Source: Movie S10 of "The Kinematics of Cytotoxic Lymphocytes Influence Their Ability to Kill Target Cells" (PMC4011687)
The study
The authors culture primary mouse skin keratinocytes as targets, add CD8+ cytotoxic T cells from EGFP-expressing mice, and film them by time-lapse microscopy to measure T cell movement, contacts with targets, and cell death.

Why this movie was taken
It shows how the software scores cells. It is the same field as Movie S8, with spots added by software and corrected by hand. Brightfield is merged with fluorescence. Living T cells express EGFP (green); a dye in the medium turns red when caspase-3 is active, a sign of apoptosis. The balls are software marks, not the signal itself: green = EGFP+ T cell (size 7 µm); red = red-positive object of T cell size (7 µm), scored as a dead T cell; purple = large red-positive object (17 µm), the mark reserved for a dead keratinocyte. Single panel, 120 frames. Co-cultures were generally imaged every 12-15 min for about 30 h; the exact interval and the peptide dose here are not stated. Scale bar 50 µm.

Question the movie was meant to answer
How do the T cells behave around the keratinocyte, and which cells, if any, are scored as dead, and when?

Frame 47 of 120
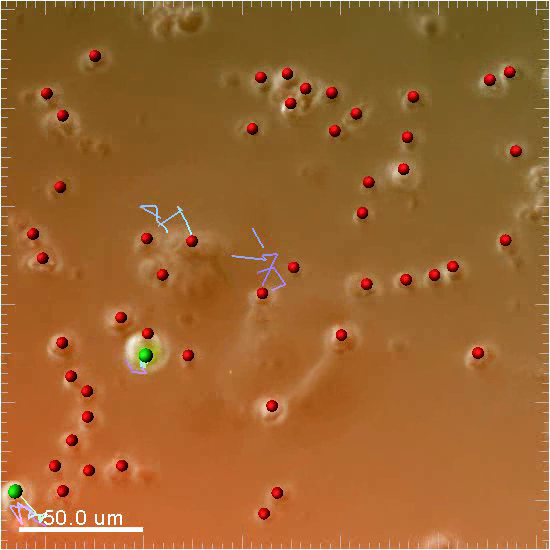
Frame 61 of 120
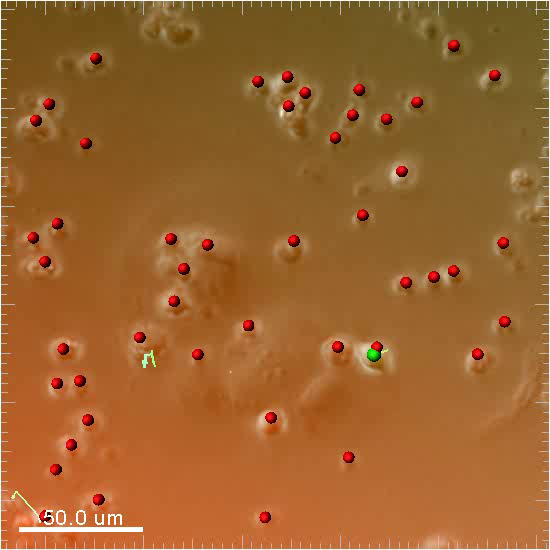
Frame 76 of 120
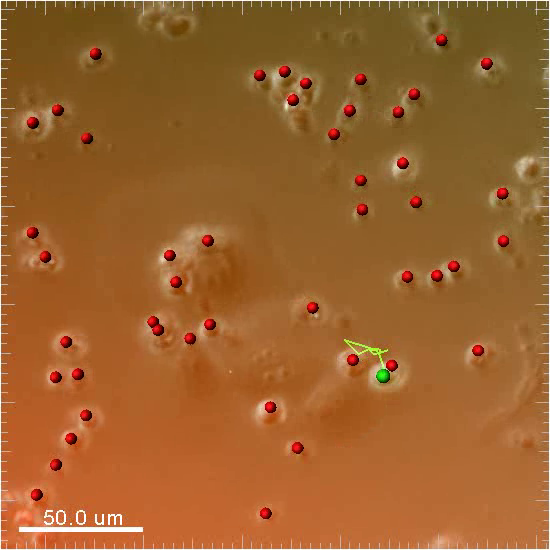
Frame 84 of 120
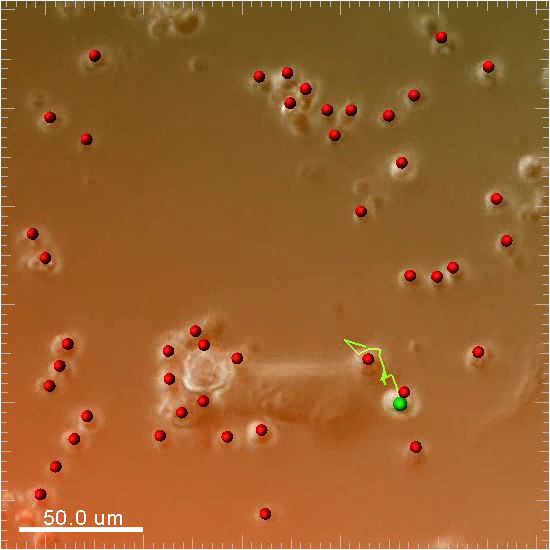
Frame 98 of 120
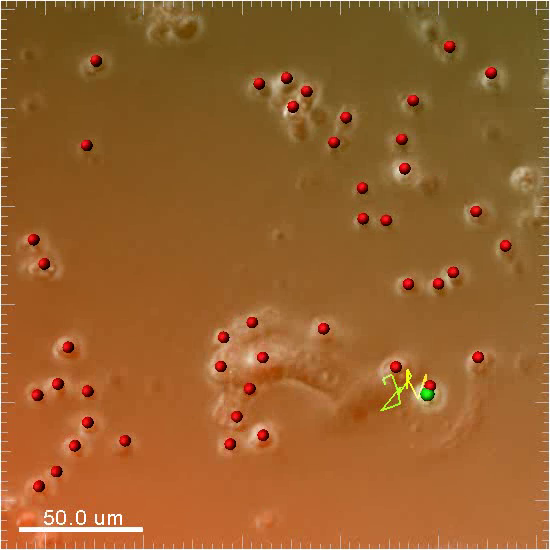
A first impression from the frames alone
Target death starts about 75 µm from the only living T cell, where earlier T cells had died. Frames: the last T cell dwells at the keratinocyte's far end from about 60. The recoil at 81-83 and the caspase-3 signal from 86 begin at the opposite end, near the sites where the left T cell (12-13), the pair (39-40) and, more loosely, the newcomer (53-54) collapsed. Knowledge: granule delivery is local, but a damaged cell usually activates caspases throughout, and sublethal hits can add up. Inference: the last attached T cell may not be the killer. Earlier contacts, the burden of lysed T cells, or a propagated contraction could explain the location better. This matters because last contact is the natural attribution rule in such an assay.

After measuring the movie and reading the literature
Keratinocyte dies far from last living T cell
In one filmed event, the skin cell that collapses and shows the death signal is probably a neighbour of the one holding the last living T cell, and no bright living T cell had been seen at its edge for 28 frames, but what killed it cannot be told.

The tests that would settle the cause cannot be run here: there is no membrane label, calcium or damage reporter, or matched no-peptide well, and there is one event in one field. In three other movies opened, none repeated it, and in S1 the one death seen had a living T cell on the target until shortly before rounding.

What is seen: the first reader's geography is right. The last living T cell sits at the far right from 60 to 109, 74-83 µm from the left mass when it collapses at 81-83. Between 80 and 82 the mass moves about 37 µm, the right-hand nucleus about 6 µm and a free dead cell under 1 µm, so the stage did not jump; a single-step match of the mass failed, so its exact shift is rough. Red in the core of the mass is at background until 81 and climbs from about 85-86. None is detected in the right-hand nuclear body. Brightfield bleed-through, a hand-moved region and shadow limit timing and sensitivity.

What is inferred: the gap probably lies between two cells, about 75%. Two domes with a groove are present from frame 1. The left one has its own spread margin, lost at 81. At 82-85 a refractile sphere stands beside a spread cell with a visible nucleus. Against this, no nucleus is resolved on the left, a taut ridge joins the two, and the right-hand body narrows and shifts with the collapse.

If so, the dying cell had bright T cells near it at 1-39 and one at its edge until 53, giving a lag of 28-42 frames. That these contacts caused the death is untested. The pair also visited the other cell, which did not turn red. A dim T cell is not excluded, because the known T cell sometimes reads as low as the mass. Spontaneous death runs at 5-7%.

The paper's legend describes a T cell attached until apoptosis, with both dying; if that means the last T cell, the pixels suggest it was on the neighbour. Killers were chosen among attached T cells, which could misassign such a case. Additive and delayed killing are published in tumour cells and simulation (PMC8410835; PMC7386628). What remains is one cautionary example of assigning a killer, not a mechanism.

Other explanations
1) One cell whose rear snaps and turns red while the nuclear end stays negative (about 20%). FOR: taut bridge, B narrows and shifts. AGAINST: two domes from frame 1, sphere beside an intact nucleus, red not seen to spread in 34 frames. 2) Red is only crowded old dead T cells (about 10%). FOR: they are there before 81. AGAINST: core at background to 81, then +45. 3) Last T cell kills A at a distance (about 10%). FOR: alive until 109. AGAINST: 56 µm or more away; paper reports little bystander death. 4) Spontaneous death. FOR: 5-7% of keratinocytes in monoculture. One event cannot exclude it. 5) Dim or unmarked T cell on A. FOR: a known T cell sometimes reads as low as the mass. AGAINST: none visible. Not excluded. 6) Stage jump, splice or mark error. AGAINST: free landmark shifts 0-1 px; same in S8 and S9.

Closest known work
Nearest: PMC8410835 (opened, passages): serial sublethal CTL hits add up; over 90% of B16F10 kills followed 2-9 encounters by distinct CTLs. Same: earlier contacts may matter more than the last. Differs: tumour cells, calcium and damage reporters, decay intervals under 50 min. PMC7386628 (opened, passages): simulation of multiple-hitting CTLs with delayed onset; tracking contacts throughout improves estimates. PMC5814191 (opened, passages): keratinocyte kills after mean 13.3 h attachment with competent CTL. PMC5520949 (opened, passages): CTL loss accompanies target loss after prolonged attachment. PMC2831829 and PMC7793284: abstracts in search only. LEFT AS NEW: one example, without mechanism, in which the red keratinocyte lay far from the last T cell and 28-42 frames after its last bright T cell; enough as a caution about assigning killers, not as a new mechanism.

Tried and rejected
Spread of red from one end of a cell: no red detected in the right-hand nuclear body in 34 frames, though shadow limits sensitivity. Arc at the far right as B's margin: appears abruptly at 59 and moves from about 96, so treated as debris. Timing by purple marks: my colour test found only track lines and no purple ball is visible in the frames viewed. Single-step template match of the mass at 81-82: failed. Green excess as proof of no T cell: too insensitive for a dim one. S7: too little detail to assign cells. Frame interval not stated, so hours are a range.

